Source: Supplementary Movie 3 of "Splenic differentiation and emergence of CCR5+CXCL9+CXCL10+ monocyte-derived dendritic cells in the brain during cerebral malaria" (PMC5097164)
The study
The authors infect mice with Plasmodium berghei ANKA, a model of cerebral malaria, and study monocyte-derived dendritic cells (MO-DCs) in the spleen and brain, including the role of the chemokine receptor CCR5.

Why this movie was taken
It is one of a set of intravital movies comparing transferred donor cells of different genotypes. Here an MO-DC-enriched population (CD11b+ CD11c+) from spleens of infected CCR5-/- mice, 5 days post infection, was labelled with CFSE (green) and injected intravenously, about one million cells, into an infected wild-type C57BL/6 mouse, also at day 5. Anti-CD31-PE (red) marks vascular endothelium. The live, anaesthetised mouse was imaged by confocal microscopy (x20 objective) through a cranial window over the parietal cortex, dura intact. Single panel with both colours merged. The caption says imaging was 15-30 min after transfer; the printed clock, small and hard to read, appears to run from about 0 to 15 min. No scale bar is visible in the frames.

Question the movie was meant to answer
Are labelled donor cells seen in this brain field, how many, where relative to the vessels, and do they move?

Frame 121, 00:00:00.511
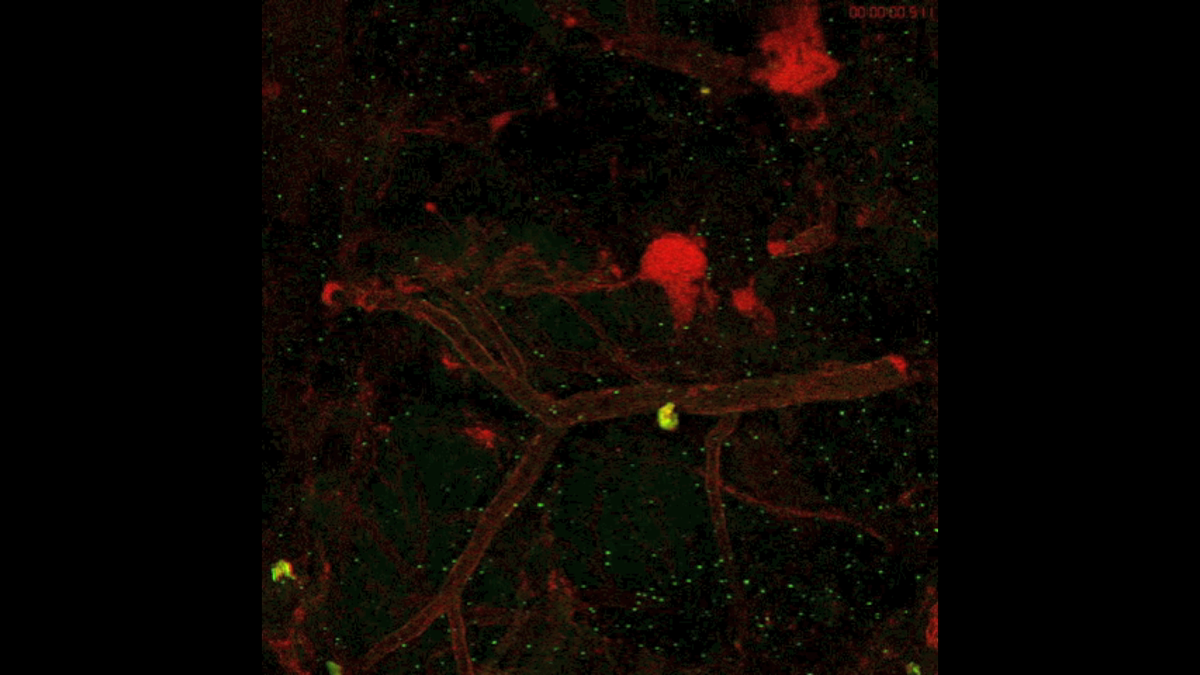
The system is the vasculature at the surface of the parietal cortex, seen through intact dura, so these are probably meningeal and superficial pial vessels. Anti-CD31 outlines the endothelium: a wide trunk forks into narrower branches, with paired wall lines where the focal plane cuts the lumen. Normally this endothelium lets few leukocytes adhere; in P. berghei ANKA infection, work elsewhere shows that it becomes activated and captures monocytes and T cells. CCR5 senses chemokines such as CCL3, CCL4 and CCL5, and the test is whether MO-DCs lacking it still reach and stay at these vessels in a wild-type host.

At the start, candidate donor cells are few. One bright, cell-sized body abuts the outer edge of the trunk near a side branch, another lies away from it, and two are cut by the field edge. Whether the first is adherent inside, outside, or merely overlapping the wall cannot be told from one plane. Their signal also appears in the PE channel, so they could be CFSE-labelled cells that bind anti-CD31, which myeloid cells express, or autofluorescent resident cells. The scattered specks are too small to count as cells. The intense PE masses may be pooled or leaked antibody. Motility cannot yet be judged.

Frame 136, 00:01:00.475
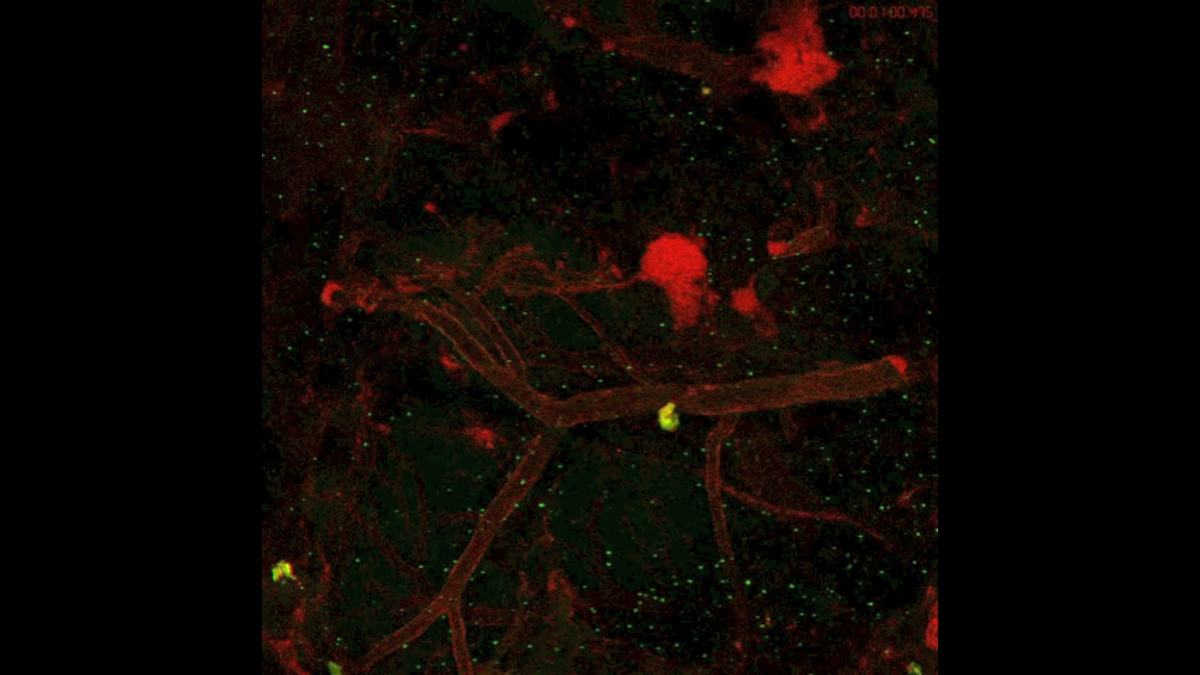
Over this minute, no new cell-sized candidate settles in the field, and the four already present stay put. The one beside the trunk keeps its lobed outline and its position relative to the side branch, shifting by far less than its own diameter. This rules out rolling or drifting with the blood, and it shows no sustained crawling. In other vascular beds, patrolling monocytes crawl at about 9 to 36 micrometres per minute [PMC5742122], roughly a cell length or more, which should have been noticeable here. Firm integrin-mediated arrest would look like this, but so would a stationary perivascular macrophage or a dying cell, so immobility alone does not show that these are donor MO-DCs. Cells passing quickly in the bloodstream could be missed between these two time points.

The lower part of the large PE mass above the trunk widens by about half, while its rounded upper part changes little in outline. Fresh antibody leakage or pooling could do this, since pial vessels leak plasma protein in this infection by day 6 [PMC3118350], but a small focal shift, which would also explain a slight general rise in PE signal, cannot be excluded. About four in five of the small specks hold their places, most of them outside the vessels, suggesting fixed granules or debris rather than circulating particles.

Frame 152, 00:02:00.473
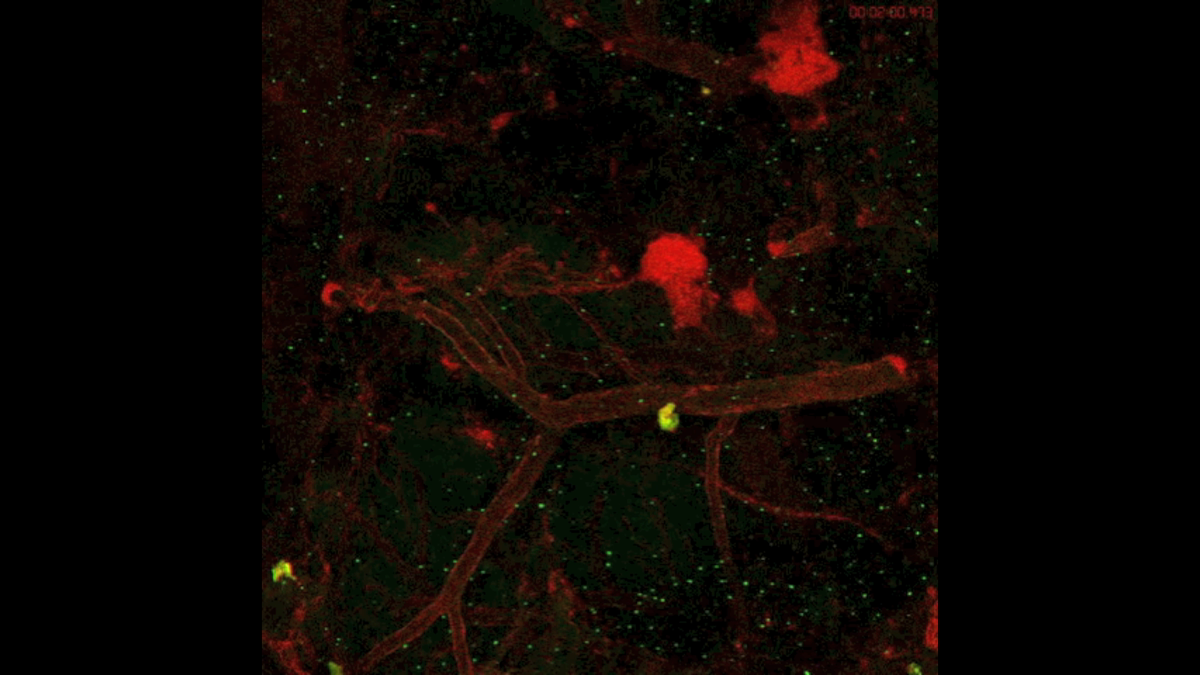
The candidate cells remain arrested for a second minute, and no additional whole cell settles along the trunk or its branches. The body beside the trunk keeps its place near the side branch, and its lobes and notch are unchanged. The isolated body farther away also keeps its arched shape and a thin, beaded process on one side. In mice with this infection, intravascular monocytes are mostly round whereas resident perivascular macrophages are stellate [PMC4102563], so a process of this kind leans toward a resident macrophage for that body, though dendritic cells can also carry processes.

Two minutes without displacement or shape change weakens the idea of a brief pause during patrolling, but still fits firm adhesion, a resident macrophage or a dying cell. With one image per minute, the movie cannot measure how many CCR5-/- cells pass in the blood without being captured. The low count fits poor recruitment, but this field alone cannot attribute it to CCR5 loss.

The lower part of the large PE mass gains a little more width and signal. Slow antibody accumulation and a small depth change remain equally possible.

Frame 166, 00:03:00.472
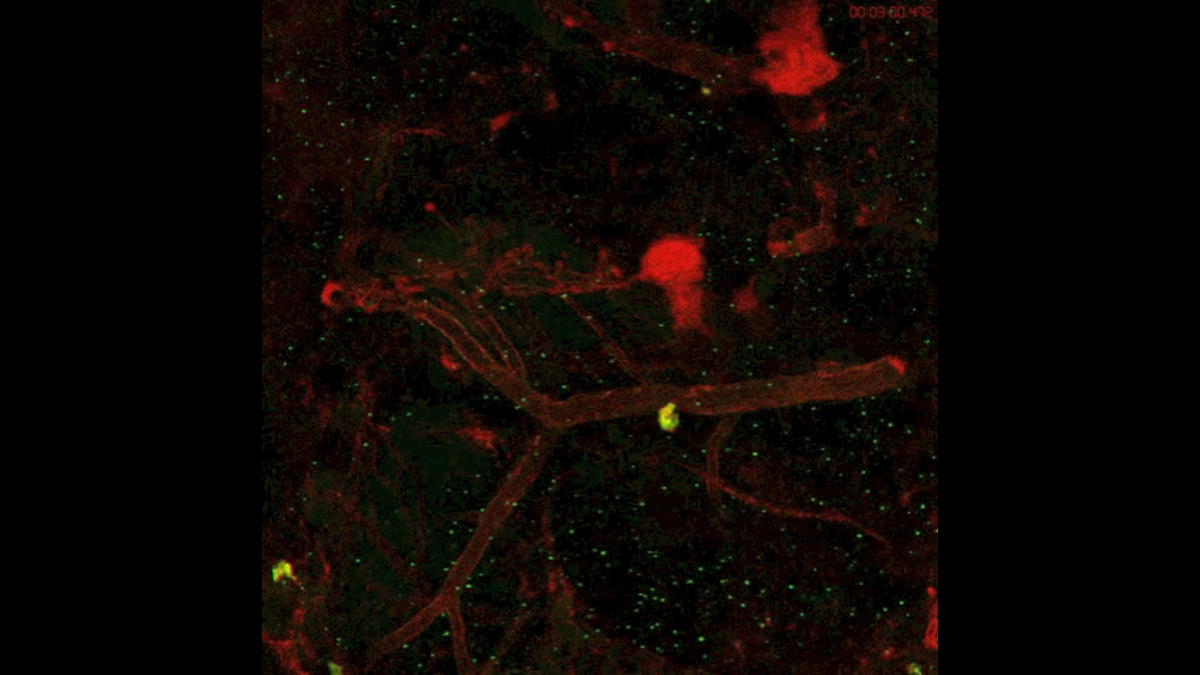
The candidate cells stay arrested for a third minute, and no new cell settles on the trunk or its branches. The body beside the trunk keeps its place, outline and notch, with no directed protrusion.

The side branch loses much of its lower course, a short PE-positive vessel stub beneath the trunk disappears, and the small PE-rich body above the trunk drops to about 60% of its signal, while the trunk stays clear. So many structures changing in one step is better explained by a shift in focal depth than by vessel closure or antibody clearance within a minute. The bright cell stays visible along with the trunk, which fits a similar depth but does not prove contact with the endothelium.

More specks are exchanged than in the previous two minutes, with more gained than lost, as expected if a slightly different layer now lies in focus. About 70% still hold their places, so most remain fixed structures rather than particles in the blood.

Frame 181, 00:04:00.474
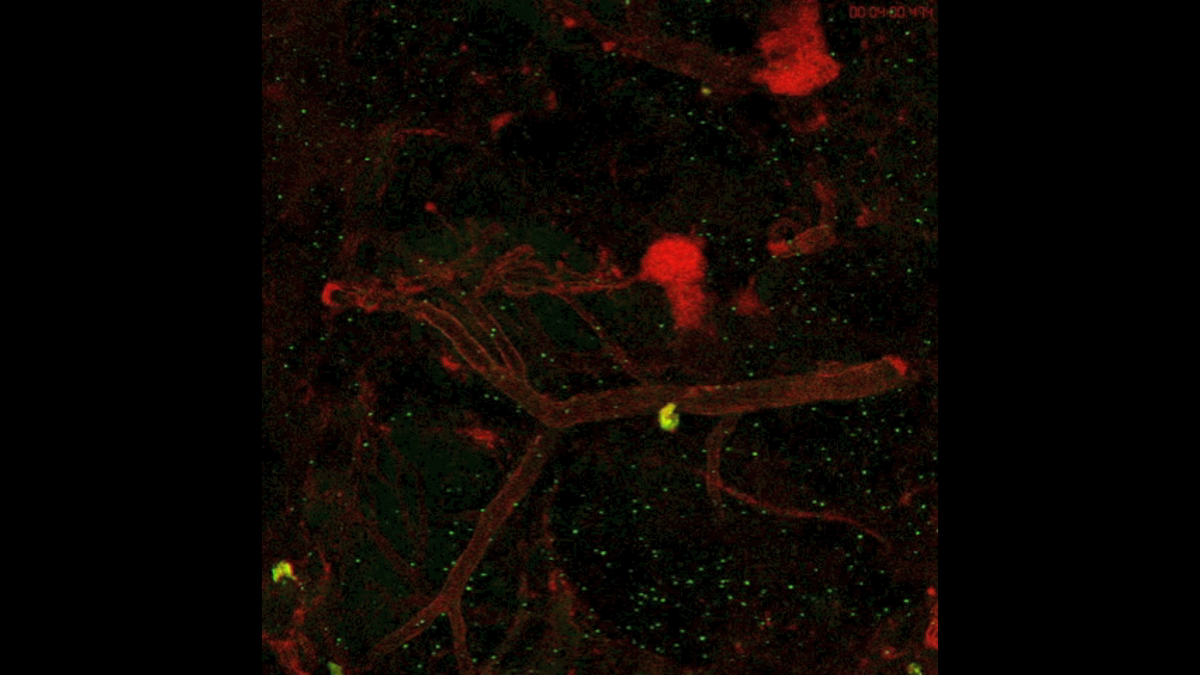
The candidate cells remain arrested for a fourth minute, and the endothelium captures no new whole cell. The body beside the trunk keeps its footing; its upper lobe still curls around a small notch without extending, so any membrane activity is not producing travel. A smaller dual-signal spot beside the upper vessel has also held its place. It could be a cell fragment or a cell mostly out of plane, so I would not add it to the count.

The fine vessel joining the trunk to the upper network can still be followed and the side branch remains open to view, which supports a change of depth over vessel closure. The small PE-rich body stays dim, so the depth change has not reversed. About three-quarters of the specks hold their places over this minute, those in the tissue below the trunk included, which fits immobile granules or debris. The remainder may be dim ones near the limit of detection, or particles that really move.

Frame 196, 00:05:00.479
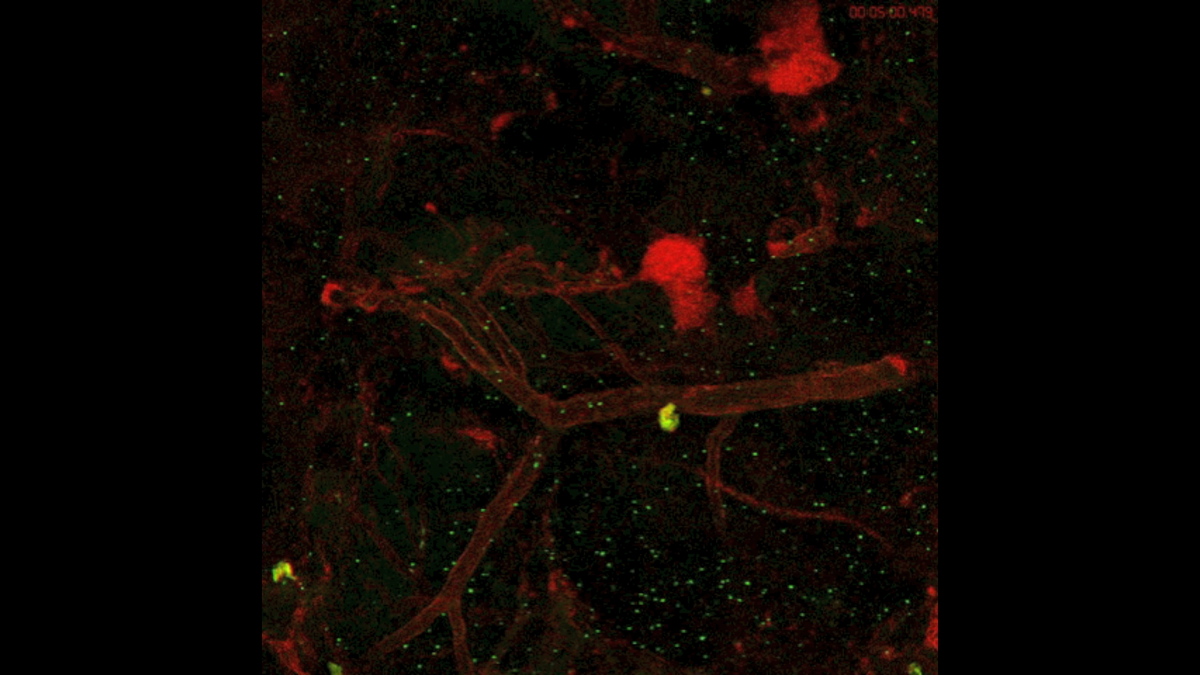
The candidate cells stay arrested for a fifth minute, and the endothelium captures no new whole cell. The body beside the trunk keeps its notched, lobed shape and its place near the side branch, and the isolated cell and the small dual-signal spot by the upper vessel also hold. A firmly adherent MO-DC could do this, but so long a stay without travel fits a resident macrophage or a dying cell equally well.

A fine vessel on the far side of the left lower branch now contains two short CFSE-channel bodies lined up along its course, where nothing lay a minute earlier. They are fainter and much smaller than the candidates. Small labelled cells or fragments passing in the blood are a reasonable guess, since a moving particle is drawn out along its path by the slow scan.

The lower part of the large PE mass regains the width it had at two minutes, and the small PE-rich body recovers part of its lost signal. The side branch's lower end also becomes clearer, so a partial return of focal depth is more likely than fresh leakage. Most specks lie in fixed places over vessels and tissue alike, so they do not report blood-borne donor cells.

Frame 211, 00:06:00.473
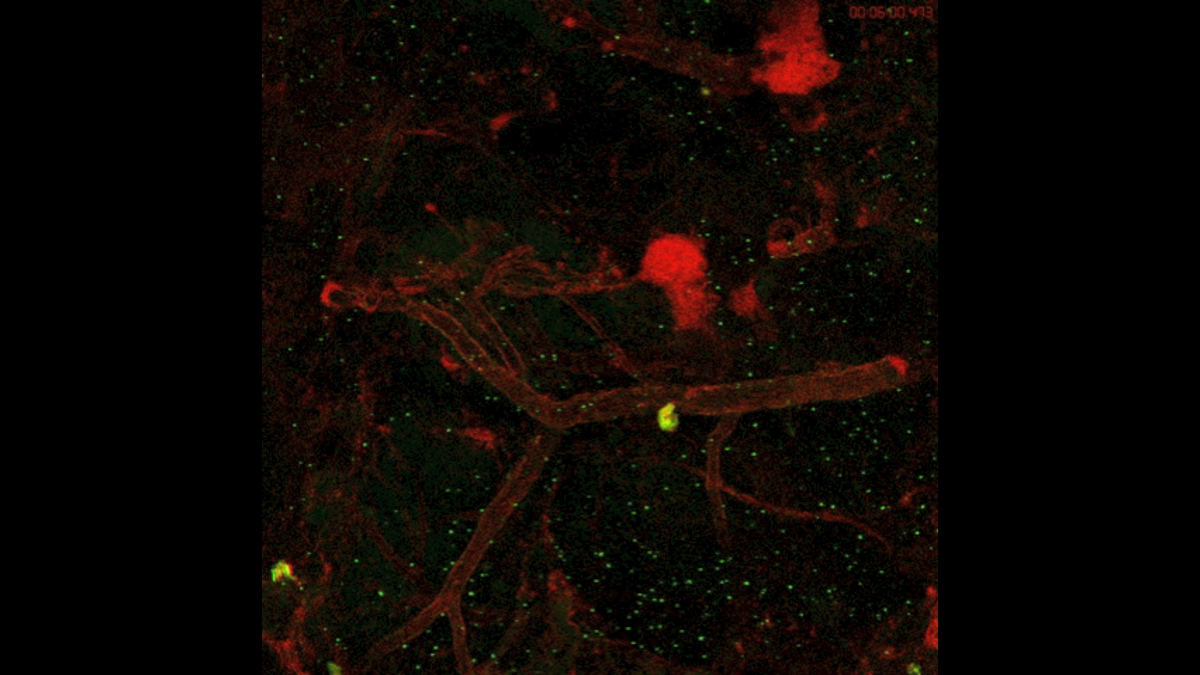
The candidate cells stay arrested for a sixth minute, and the endothelium captures no new whole cell. The body beside the trunk keeps its notch and its place near the side branch, with no net advance along the wall. The small dual-signal spot by the upper vessel has been dimming gradually in both signals without moving, so a slow change of plane or bleaching is likelier than detachment.

A very faint, elongated CFSE-channel streak is newly visible under the trunk, beyond the side branch, about half as long as the trunk is wide. It lies where a short PE-positive vessel stub was visible in the first two minutes and is roughly aligned with it, so a labelled body passing out of focus in that vessel is plausible. The two bodies in the fine vessel by the left lower branch are gone, as passing particles would be. I would not count any of these as recruited cells.

The matched movies with CCR5-sufficient donors show what frequent traffic looks like: long CFSE-positive streaks inside vessels in almost every image. Scarcity here has causes besides CCR5 loss, however. Many intravenously injected myeloid cells are held up early in lung, liver and spleen, and these vessels may be poorly perfused.

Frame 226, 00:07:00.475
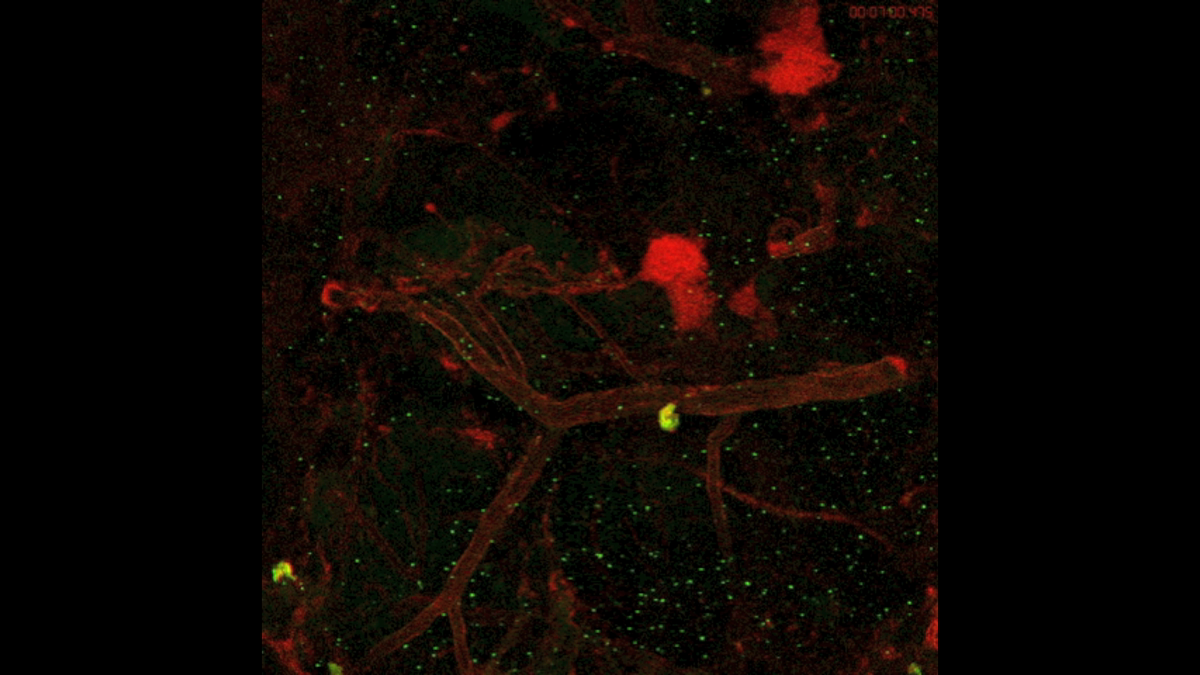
The candidate cells stay arrested for a seventh minute, and the endothelium captures no new whole cell. The body beside the trunk remains anchored near the side branch with its notch unchanged, so nothing suggests probing. The faint CFSE-channel streak beneath the trunk is gone. Being present in one image only, along the line of a vessel, fits a labelled body carried past better than a settled cell. Another small elongated CFSE-channel body lies where the fine vessels beside the left lower branch converge, near where two were seen at five minutes, so something labelled probably still circulates there. The dual-signal spot by the upper vessel persists, consistent with something fixed there.

The small PE-rich body above the trunk has recovered to about four-fifths of its signal before the dimming at three minutes and shows more of a tail. A small depth change again explains this better than fresh leakage.

CD31 shows where the endothelium is, not whether blood is flowing. Without a plasma tracer, sparse arrivals could also reflect poor perfusion of these vessels, a known feature of experimental cerebral malaria, though usually at later, symptomatic stages. The brief bodies hint at some flow in the fine vessels but do not measure it.

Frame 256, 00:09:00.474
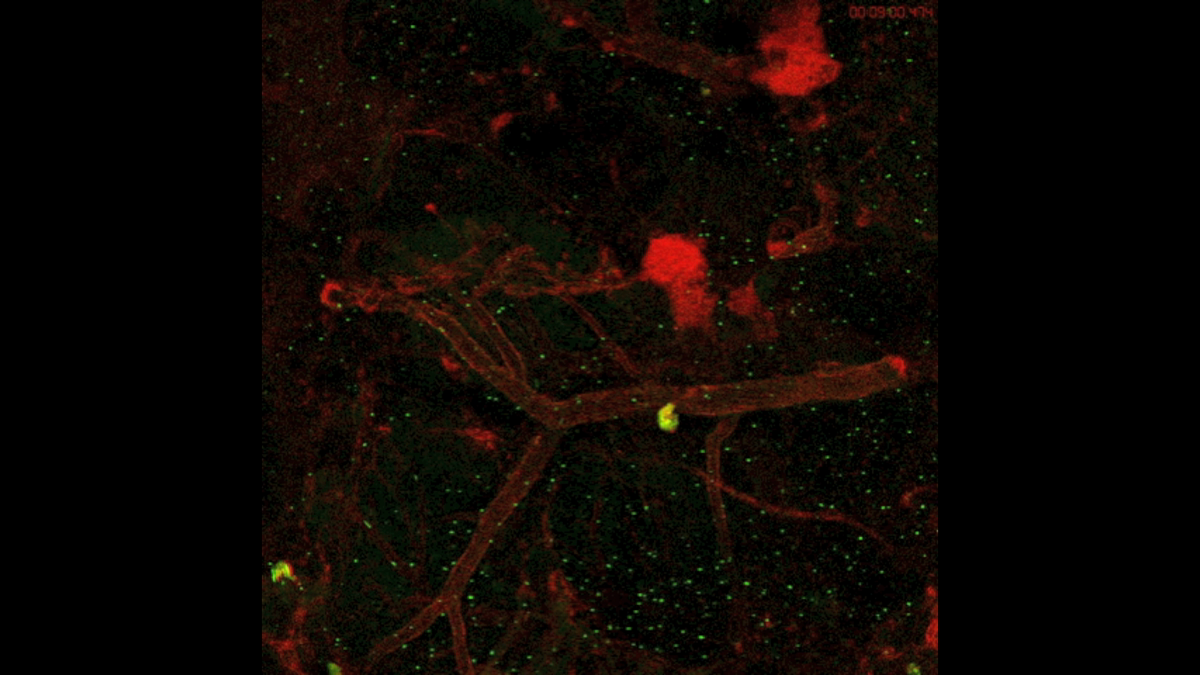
The candidate cells stay arrested through two more minutes, and the endothelium captures no new whole cell. The body beside the trunk stays near the side branch, and its lobes and notch keep the same form, with no directed protrusion and no travel. After nine minutes, ordinary intravascular patrolling is a poor explanation for these bodies; firm adhesion, residency and cell death remain open.

The large PE mass near the upper vessel still has a dark gap and smaller pockets in it, much as at the start. They could be uneven antibody or unlabelled cells excluding it, but no movement decides between these.

The specks behave differently in tissue and in vessels. In the tissue above the network nearly all hold their places, whereas over the left-hand branch they are exchanged more often, and a bright dual-signal spot has appeared inside the ring at that branch's far end, where none lay at seven or eight minutes. Small particles, such as cell fragments, platelets or debris, are therefore probably moving in the lumen. They remain far too small to count as whole MO-DCs.

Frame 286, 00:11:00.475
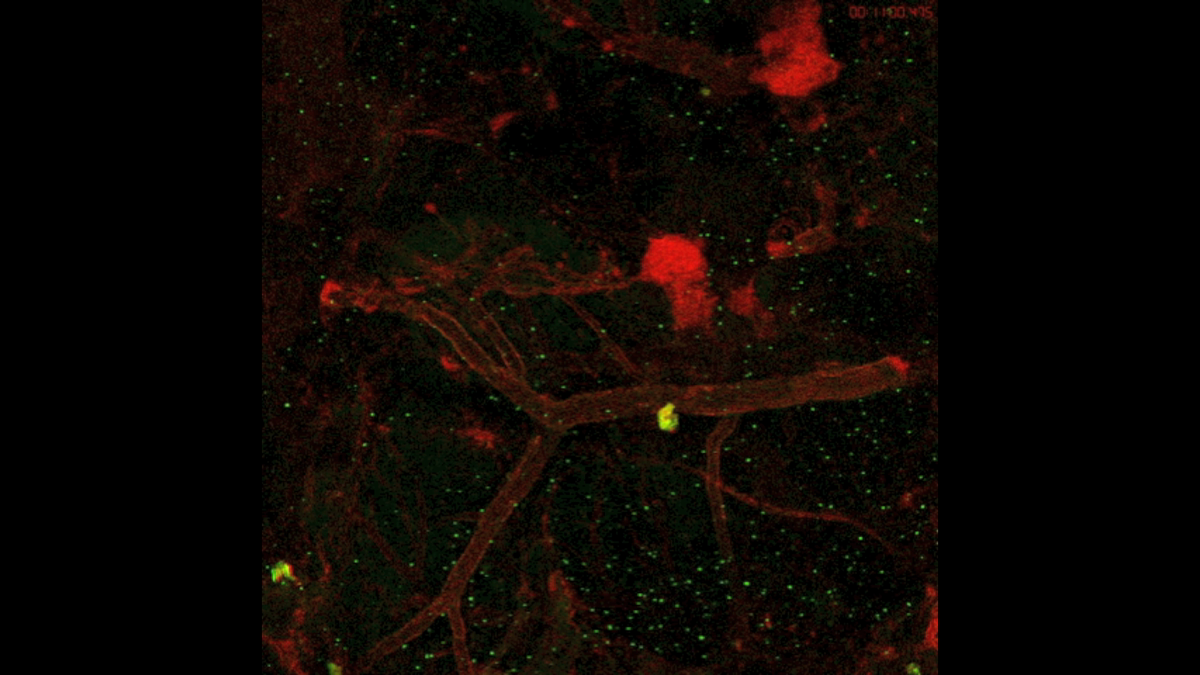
The candidate cells stay put for two more minutes, and the endothelium captures no new whole cell. The body beside the trunk keeps its relation to the vessel wall, so it shows no sign of crossing it. Lack of crossing does not tell an adherent donor cell from a resident one, because in this infection model monocytes in brain vessels were not seen to extravasate during up to 1.5 hours of imaging [PMC4102563]. The cell's outline and notch are unchanged, and it neither fragments nor loses CFSE-channel signal. That argues against active disintegration, though a dead cell can stay intact, and a resident macrophage still fits well.

The endothelial ring at the far end of the left-hand branch persists as a bright crescent, probably because the vessel turns in depth there and is cut across. A small dual-signal spot again lies within its opening, at a slightly different point from the one at nine minutes and with none there at ten, which fits particles passing through the lumen. The dark gap in the large PE mass also remains, so it is a stable feature of that mass.

